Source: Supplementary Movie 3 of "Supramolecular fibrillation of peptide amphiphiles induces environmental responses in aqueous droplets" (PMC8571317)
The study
The authors work with a synthetic, cell-free system. A water-soluble peptide precursor (PC8) is designed to react with an oily aldehyde, octanal (T8), to give a peptide amphiphile (PC8T8) designed to self-assemble. They test what this reaction does inside water microdroplets in oil.

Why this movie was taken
It is part of the basic description of the reaction under confinement. The movie is a crop of a wider field (Movie 2), showing one droplet. The droplet holds PC8, pH 6 buffer and the dye Thioflavin T (green, brighter in the presence of peptide β-sheet assemblies). The surrounding oil is dodecane with the surfactant Span 80. T8 was added at one end of the emulsion on the slide and had to diffuse across to reach the droplets. Epifluorescence microscopy, single panel, no printed clock. The stated playback (30x real time, 1 frame per second) implies about 30 s per frame, about 10 min in all; the exact time of T8 addition relative to the first frame is not stated. Scale bar 50 µm.

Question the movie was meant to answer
Does Thioflavin T signal change in a droplet after T8 is added, and if so when, where and in what form?

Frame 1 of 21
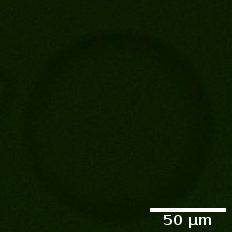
The system is a water droplet about 120 µm across, held in dodecane by a Span 80 layer at its surface: a cell-sized compartment with no living parts. Inside, the precursor PC8 is dissolved in pH 6 buffer with Thioflavin T. Its partner, the oily aldehyde T8, must travel through the surrounding oil and meet PC8 at or just inside the droplet surface. The two then join, probably by a condensation reaction, into PC8T8, whose new hydrophobic tail is designed to drive self-assembly. Thioflavin T reports this step because, as known from amyloid and other β-sheet assemblies, binding restricts its internal rotation and makes it fluoresce; free in water, it is almost dark. The experiment asks whether arriving T8 switches on assembly, and whether structure appears first at the interface or throughout the water.

At present the droplet shows no detectable assembly. Its interior is as dim as the surrounding oil, with no fibres, bright points or glowing rim, and only a faint darker ring, probably optical, marks its boundary. The dye is therefore probably still largely unbound, and PC8 alone forms nothing that it detects. Either T8 has not yet arrived, or too little product has formed; this frame cannot separate the two.

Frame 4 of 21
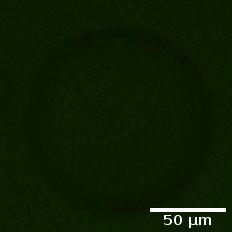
The droplet is still in its dark phase: over roughly 90 s, Thioflavin T has not brightened measurably in the water or along the Span 80-coated surface, and no fibre or bright point has appeared. The steady baseline strengthens the earlier reading that PC8 alone does not build assemblies the dye can detect, at least over this time.

The delay has two probable sources that the movie cannot yet separate. T8 may still be diffusing through the dodecane from the far end of the slide, or it may already be reacting at the droplet surface while PC8T8 remains too scarce to assemble. Peptide amphiphiles in other systems generally need to pass a threshold concentration, and often a nucleation step, before β-sheet fibres grow, so a dark droplet does not prove that the chemistry has not begun.

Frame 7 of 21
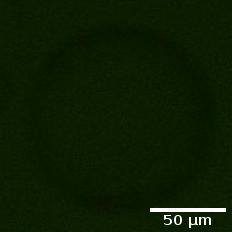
The droplet remains in its dark phase about 3 min into the movie: Thioflavin T has not brightened measurably in the water or at the Span 80-coated surface, and no fibre or bright point has appeared. Neither a slow rise nor a one-sided glow is visible, so any PC8T8 made so far has not built enough β-sheet assembly for the dye to report, although a very weak signal could be lost in such dim images.

Simple diffusion estimates suggest where the wait could lie. A small molecule crosses a droplet of this size in seconds, but needs several minutes to spread through a millimetre of oil. Mixing inside the droplet is therefore unlikely to explain the delay; supply of T8 through the dodecane, slow reaction at the interface, or a nucleation threshold all remain possible.

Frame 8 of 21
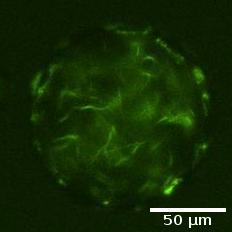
PC8T8 has switched from undetectable to assembled within one interval of about 30 s: curved fibres, some 10 to 25 µm long, and brighter clumps now fill the droplet. Thioflavin T is probably bound to β-sheet-rich structures, and because single peptide fibres are only nanometres wide, each visible strand is probably a bundle. The oil stays dark, as expected if the peptide is confined to the water.

Such a jump after a flat baseline favours cooperative assembly, in which product passes a threshold, nucleates and then elongates quickly. Supply seems to set when this happens: in the wider recording from which this droplet is cropped, some droplets nearer one side brightened 30 to 60 s earlier, while those on the far side are still dark. A front of T8 crossing the emulsion probably reached this droplet shortly before, but its steepness and nucleation could both explain why the onset is so sharp.

Clumps and short strands stud the Span 80-coated surface, where T8 enters, while others appear across the interior. The interval is too long to show which came first, and epifluorescence cannot tell fibres inside the water from those on the droplet's upper or lower surface.

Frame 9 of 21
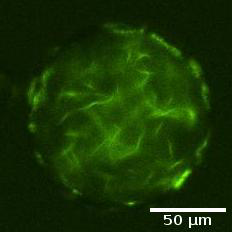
PC8T8 assembly continues, now building on existing structures: the droplet interior is brighter, more strands are visible between the earlier ones, and several surface clumps have lengthened into short bands along the Span 80-coated boundary. This change is smaller than the preceding jump from darkness, as expected once nuclei exist and T8 keeps supplying product. The hazy glow probably mixes fine, unresolved fibres with out-of-focus ones, while the oil stays dark.

The assemblies are also moving. Most surface clumps have shifted counterclockwise around the boundary by roughly 5 to 15 µm, and the longest interior fibre has changed its bend but remains recognisable. The surface steps look unequal, so flow along the interface may add to any whole-droplet rotation. Uneven T8 arrival or the amphiphilic product could drive such flow by creating surface-tension gradients, but ordinary drift in the oil remains possible. The mobile clumps suggest that no rigid, continuous peptide shell has formed yet.

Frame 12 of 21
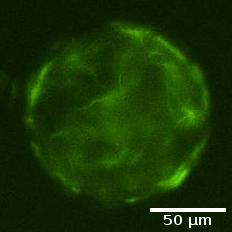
PC8T8 assemblies are consolidating at the Span 80-coated surface: over about 90 s, separate clumps and short bands have widened and lengthened into longer, smoother arcs, although gaps remain. Meanwhile the interior has lost most of its sharp strands to a patchy haze; the long central fibre persists but is fainter. Product may be joining surface structures near where T8 enters, or interior fibres may be adsorbing there, since amphiphiles favour oil–water interfaces. Fewer sharp strands need not mean disassembly: they could have merged into an unresolved network, left the focal plane, or dimmed through Thioflavin T bleaching.

The earlier counterclockwise motion has not continued. Surface patches shift only about 2 to 5 µm, mostly clockwise, and interior strands move most in the first 30 s and little afterwards. This slowing fits fibres entangling into a soft gel or linking at the surface, but weaker interfacial flow would look the same.

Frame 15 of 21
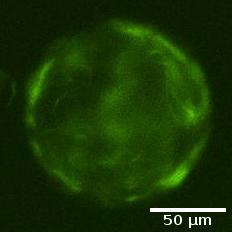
PC8T8 assemblies at the Span 80-coated surface are now nearly fixed in place and still joining up. Over about 90 s the main patches shift by only a micrometre or two, while the arcs smooth out and their narrow gaps slowly brighten, as if fibres were packing or adsorbing there. Wider open stretches remain, so this is not yet a complete shell.

The interior is less settled. What looks like the long central fibre, judging by its matching bend, slides about 15 µm in the first 30 s, largely along its own length and toward the boundary. It holds almost still for the next 30 s, then leaves only a short, faint, more steeply angled piece. Nearby hazy patches stay put, which weakens my earlier idea of a gel through the whole interior: surface assemblies are probably anchored, while some fibres remain loose in the water. The fibre most likely tilted or drifted out of focus, though breakage or bleaching could contribute, and a second fibre coming into focus could mimic the slide. Thioflavin T shows no further broad rise, so net assembly has probably slowed.

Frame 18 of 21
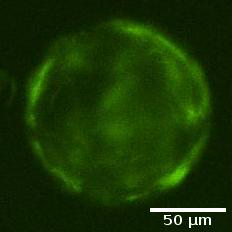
PC8T8 assemblies at the Span 80-coated surface have reached a nearly steady arrangement. Over about 90 s the main arcs keep their positions within a micrometre or two; the narrow seams between them brighten a little more, but the wide gaps persist. Product formation has probably slowed as PC8 runs low, but a Thioflavin T plateau could also reflect limited dye or a balance between new binding and bleaching.

The interior continues to lose its last sharp strands, gradually rather than in one step, while its broad hazy patches keep both their place and, overall, their brightness. Such fixed patches are probably assemblies anchored on the droplet's upper or lower surface, seen out of focus, which further weakens the idea of a gel through the whole interior. Loose fibres may be joining the surface, but no strand can be followed doing so. Strong bleaching alone is unlikely, because it should also dim the haze and the surface, yet the haze and the brightest surface patch hold their signal; thin strands leaving the focal plane would fade in this way.

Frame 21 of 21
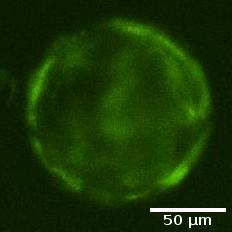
The PC8T8 assemblies have settled into what looks like a lasting arrangement: over these final 90 s the surface arcs stay in place, the wide gaps between them remain open, and the brightest patch keeps its Thioflavin T signal. Most of the peptide there is probably packed or tethered along the Span 80-coated boundary. The droplet also stays round and about the same size, so this incomplete, patchy coat does not visibly deform it.

Inside, the broad haze remains with only small changes in outline, and hardly any distinct strands are left. Its persistence fits out-of-focus assemblies on the upper or lower surface. Confocal sections of other reacted droplets in the same study support this, with bright rims around mostly dark interiors and fibre mats over the caps, although a fine network in this droplet's water is not excluded.

Overall, Thioflavin T reports a delayed, abrupt onset at about 3 to 3.5 min, with fibres across the droplet, then a shift toward surface arcs. In the wider recording onset sweeps across the emulsion from one side over several minutes, so T8 supply probably set much of the delay; how much reaction and nucleation added, and whether PC8 has run out, remain open.

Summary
The droplet, about 120 µm across, is a cell-sized compartment in which oil-borne T8 should meet water-borne PC8 at or near the Span 80-coated surface. The joined product, PC8T8, is designed to self-assemble, and Thioflavin T brightens on binding its β-sheet structures. From 0 to 3 min the dye stayed at baseline, so PC8 alone built nothing detectable. By 3.5 min curved fibres and clumps filled the droplet, and by 4 min there were more strands while surface clumps lengthened and moved along the boundary. In the wider recording onset sweeps from one side to the other over several minutes, so T8 supply probably sets much of each droplet's delay; the abruptness within this droplet fits nucleation followed by rapid elongation, though a steep T8 front could also sharpen it. From 4 min interior Thioflavin T signal fell slightly and then levelled off. By about 5 min surface motion had largely stopped, and the assemblies merged into arcs while sharp interior strands faded or disappeared. By 7 min the arcs were nearly fixed; only their narrow seams went on brightening slowly up to 10 min. The final state is an incomplete surface coat plus interior haze, which is probably mostly out-of-focus assemblies on the upper and lower surfaces: confocal sections of other reacted droplets in the study show bright rims, mostly dark interiors and fibre mats over the caps.

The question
Yes: Thioflavin T signal rises strongly in this droplet. Frames 1–7 are dark, and frame 8 shows assemblies, placing detectable onset between about 3 and 3.5 min of movie time. They appear as fibres and clumps both across the droplet and at its boundary (frames 8–9), then mainly as surface arcs with diffuse interior haze (frames 15–21). The movie answers form clearly and when only partly, because the time of T8 addition is unknown. Where is also partial: the 30 s interval hides the first site, and epifluorescence blurs depth. One droplet cannot by itself show that T8 caused the change, but two companion recordings point that way: neighbouring droplets switch on in order of position, and enzyme-containing droplets without T8 show no fibres, while the matching ones with T8 do.

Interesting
First, the assemblies seem to shift from interior fibres to surface arcs between 4 and 7 min. Sharp interior strands fall by about four fifths, but interior signal above background by only about a fifth, so much of the peptide has probably spread or left focus rather than dissolved. Amphiphilic fibres may adsorb to the interface, or new product may accumulate there. I am confident of the pattern but unsure of the cause, since focus drift and bleaching could contribute. Fast confocal stacks with labelled PC8 would test it.

Second, many surface clumps move up to about 15 µm just after onset, shift back by a few micrometres in the next 30 s, then nearly stop. Uneven surface tension may drive flow until linked fibres resist it; my confidence is low, because drift is possible. Tracer beads in water and oil, with T8 supplied from different sides, would separate these explanations.

Third, wide surface gaps persist to 10 min. Limited PC8 or competition with Span 80 could prevent closure; I am moderately confident that the gaps lack dye-bright assemblies, but not that they lack peptide. Labelled peptide, varied PC8 and Span 80 concentrations, and photobleaching recovery would test coverage and mobility.

